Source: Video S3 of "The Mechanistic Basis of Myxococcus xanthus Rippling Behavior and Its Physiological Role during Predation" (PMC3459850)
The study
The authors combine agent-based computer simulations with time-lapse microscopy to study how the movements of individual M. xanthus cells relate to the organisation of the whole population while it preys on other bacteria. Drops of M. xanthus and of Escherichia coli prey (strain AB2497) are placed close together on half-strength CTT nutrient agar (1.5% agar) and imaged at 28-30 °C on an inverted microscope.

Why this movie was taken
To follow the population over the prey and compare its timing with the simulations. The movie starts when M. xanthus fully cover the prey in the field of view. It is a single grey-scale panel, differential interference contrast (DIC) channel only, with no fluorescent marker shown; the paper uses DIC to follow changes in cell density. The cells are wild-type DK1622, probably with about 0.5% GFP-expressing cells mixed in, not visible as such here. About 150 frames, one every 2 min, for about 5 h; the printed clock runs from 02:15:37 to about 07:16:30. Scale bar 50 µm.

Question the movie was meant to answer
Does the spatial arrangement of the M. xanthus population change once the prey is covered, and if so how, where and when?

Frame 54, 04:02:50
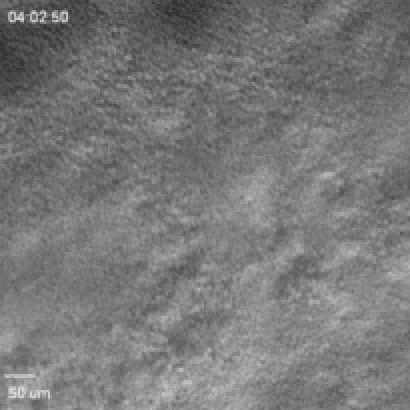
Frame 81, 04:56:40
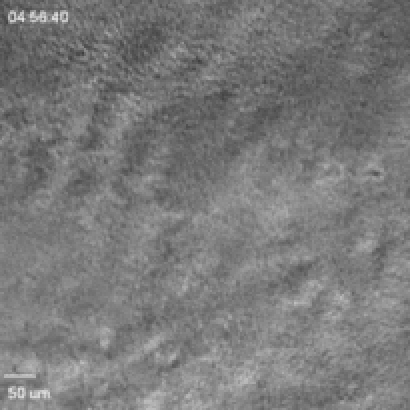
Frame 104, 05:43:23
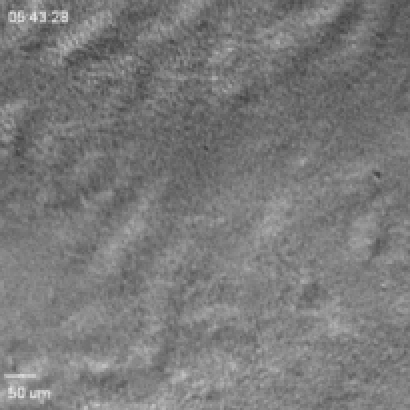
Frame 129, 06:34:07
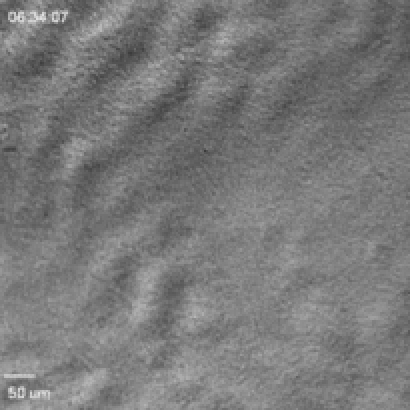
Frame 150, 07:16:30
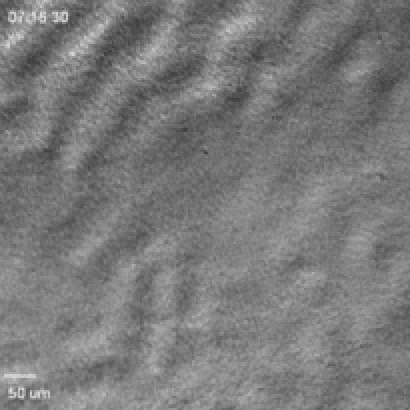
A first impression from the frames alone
The train turns from mostly one-way waves into a pulsing standing pattern while keeping the same rhythm. Early crests in the outer part are tilted in the kymograph. Later stripes in the strongest part become nearly vertical and alternate in place, while the spacing of stripes in time hardly changes. The strongest oscillation also shifts: after about frame 120 the outer-middle part of the line weakens while the middle stays strong. Balanced opposing waves are known in M. xanthus ripples, but a slow change from unequal to equal opposing waves over an hour or more is not explained by the background. Possible causes are gradual equalising of the two opposing cell streams once the invading edge has passed, or reflection from a boundary.

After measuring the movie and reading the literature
Line where opposite bacterial ripples start drifts
In one film of predatory Myxococcus bacteria, density ripples ran away in opposite directions from a line that crept outwards over about an hour, so that the ripples at some places changed from running outwards, through pulsing in place, to running inwards, with little change in rhythm.

Myxococcus ripples are crests of crowded cells that run towards each other and seem to pass through or reflect. Equal opposing sets pulse in place; unequal sets travel. The first reader saw a train go from travelling to pulsing. What is not known comes first: the cause was not tested, DIC does not show cell streams, and neither other experimental movie shows the full event (0 of 2).

The change itself is real here. I separated the two directions with a two-dimensional Fourier split on the printed clock. In the top middle, outward (up-left) waves held about 85% of the power from about frame 60 to 100, the two were equal near frame 109, and inward waves then held up to about 70%. The period stayed at 8.5-9.0 min. Synthetic one-way, standing and mixed waves were recovered correctly, and specks move little.

It is not the same everywhere. Of seven overlapping regions, five that were strongly outward reached or passed balance, only two ended negative (one weakly), and two kept one direction; three that reached balance ended slightly or clearly positive again.

The spatial test explains the main change. On 13 lines along the wave direction, all 24 direction changes were diverging and none converging. On all five central lines where the point could be followed across consecutive windows it first moved outwards, at about 0.7-2.3 µm/min. Kymographs show divergence and later a checkerboard, and a phase-gradient method agrees for frames 84-126. This is one boundary in one movie, and the lines are not independent. After about frame 120 several direction changes appear and part of the train swings back, so the late state is a patchy, near-standing pattern, for which equalising streams remain possible. The reported weakening on the reader's line is a node where opposing waves cancel.

S6 has neighbouring opposite one-way patches in 3 of 6 regions, steady for 40 min. S2 changes balance moderately in two of four regions, with contrast jumps. Simulations stay nearly balanced over the whole field, though local patches can be uneven.

The paper presents this movie as ripples emerging over hours. Its Fig 2E shows one-tilt stripes giving way to crossed ones, unremarked in the passages read; Fig S8 and Fig 3 do not address it. Searches found no report of drifting ripple boundaries, but two older ripple papers were unavailable. Labelled cells on both sides of such a line, in several fields, would test cause and generality.

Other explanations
1. Opposing streams gradually equalise after the edge passes (first reader): about 20%. For: early direction matches the advance of the dark edge; the DR wave grows; 5 of 7 regions reach balance. Against: overshoot to −0.43 and −0.56, top right DR from frame 71 on, left train still UL at the end, and ordered shift of the diverging point. It may still describe the late state.
2. Reflection at a boundary: about 5%. For: nodes and a quiet zone beside the train. Against: a passive reflector cannot make the returning wave stronger than the incoming one, and the balance point moves. Not tested with an independent boundary.
3. Crest rotation against the sampled line: below 3%. The UL wavevector does turn from about 52° to 28°, but the 2D split uses no line.
4. Drift, contrast or frame timing: below 2%.

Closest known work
PMC3459850 (opened) is nearest: counter-travelling ripples that reflect; Fig 2E incidentally plots a one-way to crossed change. Left as new: measured balance of the two directions over time, and a diverging line that shifts within the train. PMC8570273 (opened, keyword passages): rippling on prey in wild type and 49 of 50 mutants; no direction balance in what I read. PMC8468851 (opened, keyword passages): method for ripple images; no direction balance in what I read. PMC9177070 (abstract only): travelling and standing modes of Min protein waves, not swarming cells. PMC10495355 (abstract only): cell tracking in predation. Two older ripple papers I tried by recalled ids were not in the open collection; Welch & Kaiser 2001, Sliusarenko 2006, Igoshin 2001 and Scheel & Stevens remain unread leads that could contain the idea.

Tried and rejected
- Synthetic waves on shuffled late frames: swamped by real waves left in them; replaced by early frames.
- Phase correlation for drift failed on three frame pairs; replaced by specks.
- Whole-field reversal: whole-field index is near 0 to −0.18 after the first window.
- Loss of oscillation in the outer-middle: it is a node.
- My earlier claim that simulations show only balanced waves: narrowed, because local patches reach 0.71.
- A single zero line for the whole period: narrowed to frames 83-124.
- Simulation period: frequency grid too coarse; not used.

